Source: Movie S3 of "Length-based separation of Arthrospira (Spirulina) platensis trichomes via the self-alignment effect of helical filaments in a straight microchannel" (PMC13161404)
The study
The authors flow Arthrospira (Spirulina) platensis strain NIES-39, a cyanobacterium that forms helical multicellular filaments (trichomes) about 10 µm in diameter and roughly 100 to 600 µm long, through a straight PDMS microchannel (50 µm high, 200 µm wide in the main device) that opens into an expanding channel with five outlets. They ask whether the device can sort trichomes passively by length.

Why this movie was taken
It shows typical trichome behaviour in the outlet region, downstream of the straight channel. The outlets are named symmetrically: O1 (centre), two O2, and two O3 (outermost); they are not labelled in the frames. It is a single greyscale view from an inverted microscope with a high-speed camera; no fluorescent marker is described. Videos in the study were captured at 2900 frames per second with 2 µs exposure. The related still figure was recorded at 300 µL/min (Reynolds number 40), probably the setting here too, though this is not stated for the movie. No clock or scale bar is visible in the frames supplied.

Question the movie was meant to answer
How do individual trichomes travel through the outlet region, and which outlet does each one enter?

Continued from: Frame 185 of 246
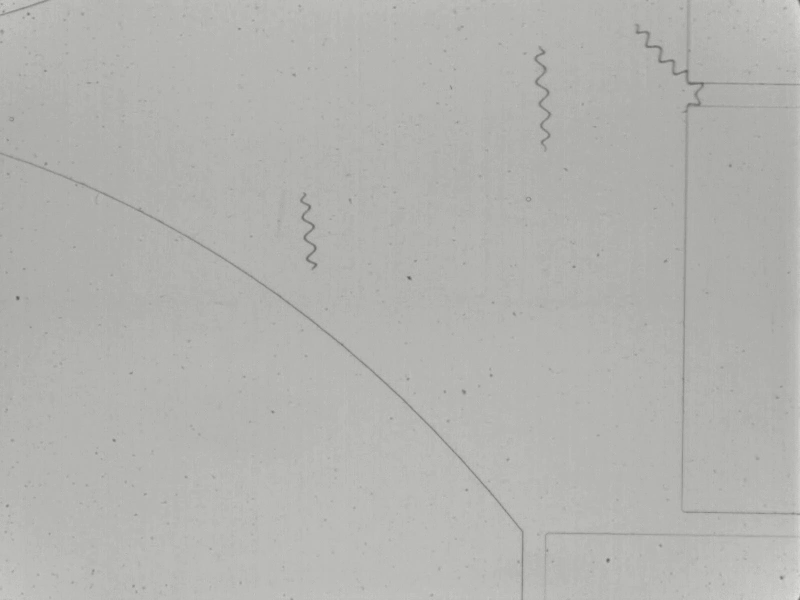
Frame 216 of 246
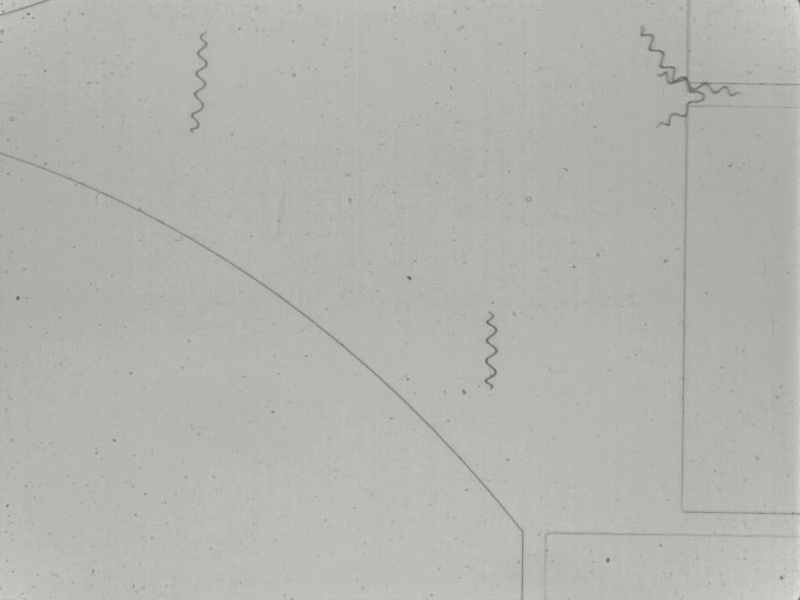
O1 now catches a second trichome on top of the held one, so long coils are piling up at the central outlet. The longer arrival creeps forward steadily and crosswise, then surges late in the interval and folds into the mouth, leaving an arm outside each block corner. The held trichome barely moves until then. Afterwards a coil section extends lengthwise into O1, probably the held trichome's freed short end, while its long arm still trails outside. The newcomer's contact, or pressure behind the partly blocked mouth, could have dislodged it, but the overlap makes identities uncertain. No fragments are visible.

The short trichome briefly tilts further past crosswise, then swings back and settles almost exactly crosswise, as expected if sideways stretching restores alignment. Its forward motion slows while its outward motion more than doubles, so O2 or O3 is likely, with O3 favoured because it lies along that passage.

Another longish trichome enters fast, straddling the midline and already nearly crosswise.

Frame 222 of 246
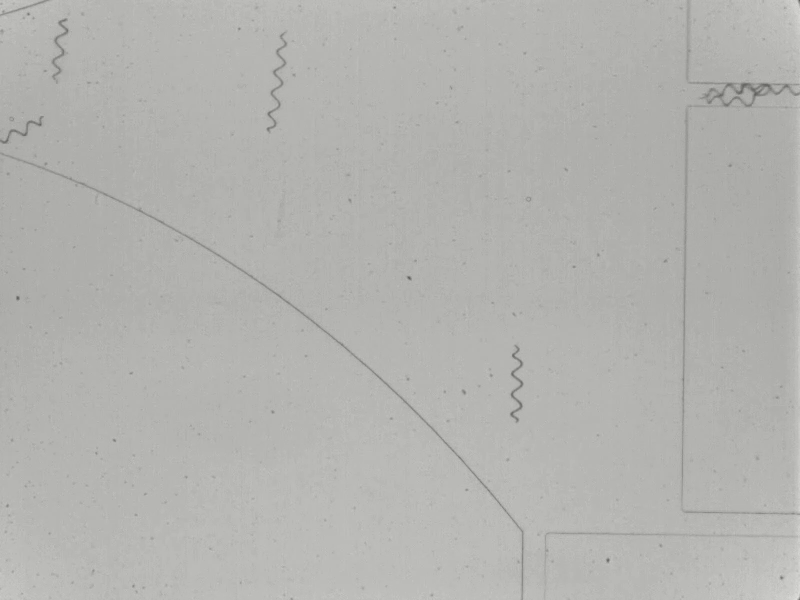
O1 now clears its pile-up: both tangled trichomes slip in together, so the blockage was another temporary delay. The lengthwise section slides ahead while the outside arms swing round the block corners and fold back. The bundle gathers speed as the last arms come free, probably because the pull into the narrow passage overcomes corner contact and bending resistance. No fragments are visible, although the overlap could hide a break.

The short trichome stays crosswise and keeps its length as it moves about one and a third times as far outward as forward, still favouring O3. The longish midline trichome travels almost straight ahead, slowing slightly with little turning.

Two short trichomes enter near the end of the interval. One, lying just beyond the midline in the opposite half, is already nearly crosswise and about half again as fast as the one beside the curved wall, whose inner tip leads. This repeated wall-side tilt fits drag-generated shear upstream, before spreading flow rotates the coils.

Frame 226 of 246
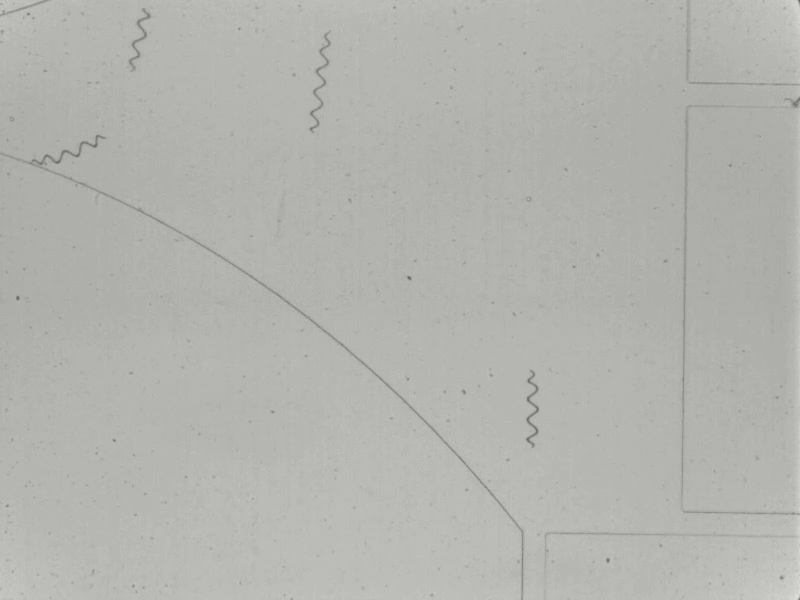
O1 now carries the two-trichome bundle almost out of view, so its mouth is open again. The tangle still spans much of the passage but travels steadily, and leaves no fragments at the corners. Joined cells thus seem to tolerate tight folding alongside a neighbour, though a break hidden within the bundle remains possible.

Upstream, the short trichome just beyond the midline moves nearly twice as fast as the longish one ahead of it, again fitting flow that slows through the expansion. It drifts further into the opposite half, with the end nearer that wall slightly leading, while the longish trichome goes straight ahead without turning.

The wall-side short trichome, now wholly in view, slides along the curved wall with its outer end at or near contact. It has not begun turning crosswise, so wall drag probably still balances the spreading flow here. The short trichome nearing O3 moves more steeply outward, just over one and a half times as far as forward, still crosswise and aligned for lengthwise entry.

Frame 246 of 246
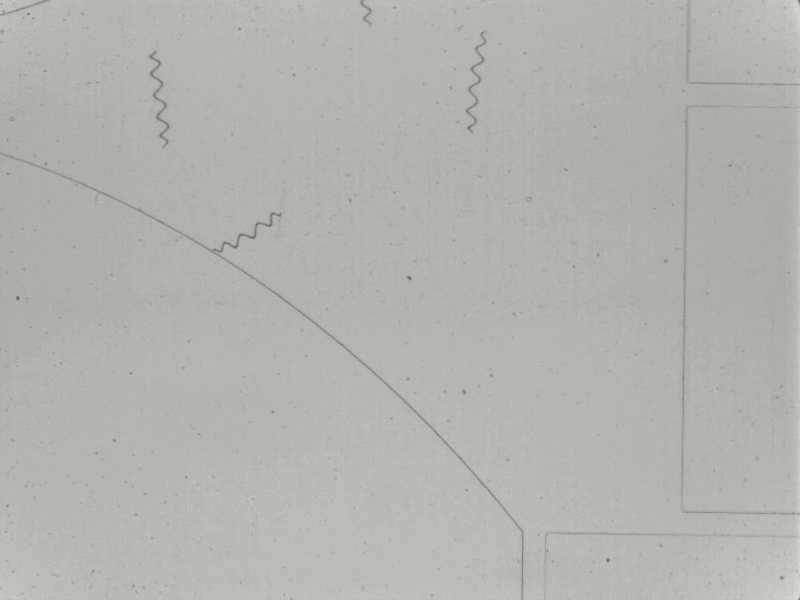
O3 takes in the short trichome lengthwise, settling the prediction. Its outer tip leads while its inner tip swings forward, so the coil bends slightly at the mouth but does not hairpin. Its speed rises more than fourfold between its approach and the passage, consistent with fluid accelerating as it funnels in. O1 has also cleared its bundle.

The wall-side trichome now begins turning crosswise, by about ten degrees, while its outer end stays at or near the wall and its speed falls by about half. Spreading flow probably now outweighs wall drag. The short trichome beyond the midline becomes crosswise as it drifts mostly out of view on the opposite side. The longish one slows toward O1 with little turning, and a similar-length trichome arrives fast and nearly crosswise. Their outlets stay undecided.

Across the movie, short trichomes entered O1, O2 and O3, while all five longer ones entered O1, including one that began to one side of the midline. Starting position across the flow therefore seems to set the route; any length bias would need larger counts.

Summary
Arthrospira trichomes are flexible coils of joined cells that pass through this expansion as passive cargo: helical ones glide at only about 0.02 µm per second on agar (PMC5945045). No clock is shown; if every recorded frame is included, the 246 frames span about 85 ms.

Trichomes entered fast, slowed as the flow spread, and mostly lay or turned crosswise (frames 25–63), probably through compression along the stream and stretching across it. Near either wall they entered inner tip leading and turned later. They then fanned out according to position, and sped up several-fold where fluid funnelled into an outlet.

A close pair entered O3 by frames 21–25. A trichome folded into a hairpin at O1 (frame 49) and cleared by frame 63. A short one took O2 by frame 79. Others entered O1 and O3 by frame 123, and two short ones entered O1 by frames 154 and 185. Two long trichomes tangled at O1 (frame 216) and cleared it by frame 222; another short one entered O3 by frame 246.

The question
The movie answers how trichomes travel clearly, but sorting by length only partly. They follow diverging streamlines, mostly crosswise, then enter lengthwise or folded. I followed twelve to an outlet: seven to O1 (frames 49–63, 92–123, 154, 185, 216–226), one to O2 (63–79) and four to O3 (21–25, 92–123, 226–246). Position predicts the outlet: compared partway along the expansion, all seven within about a fifth of the half-width from the midline took O1, the one about halfway out took O2, and the four about two-thirds or more out took O3. All five longer ones took O1; the seven shorter ones split into two O1, one O2 and four O3. That leans toward length sorting, but numbers are small, two of the O3 trichomes travelled as a pair, the groups are only about 15% apart in length at their nearest, most of one half is out of view, and positions were set upstream. In Movie S2, a long trichome fills the straight channel bent into a U and stays central, while a shorter one rides one wall and leaves to that side; that fits length setting position, but is two examples. Four trichomes in frame 246 remain undecided.

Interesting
1. Trichomes folded tightly at O1 without visible fragments (frames 49, 185, 216–226). Their cell junctions may tolerate brief, sharp bending. I am confident of the folding, but not of freedom from damage, because tangles could hide breaks. Test: compare length distributions, viability and regrowth before and after passage, and film the mouth at higher magnification.

2. Coils that entered outlets lengthwise kept their length to within about 6%, yet others folded sharply at the mouth. In another strain, helical trichomes resisted bending more than straight ones (PMC5945045), so the folding probably reflects strong flow against the corners rather than a soft coil. Moderately sure, as pitch was not measured. Test: track pitch and contour length across flow rates, and compare straight mutants.

3. Two pairs travelled together in frame 1: the side-by-side partners match in length within about 5%, the nearly end-to-end ones within about 15%. They could be daughters of recent breakage, but a pair differing about twofold in length also came to travel together (frame 123), so chance meeting or entanglement is at least as likely; low confidence. Test: film upstream for breakage, dilute the culture, and compare how well partners' lengths match against random pairs.

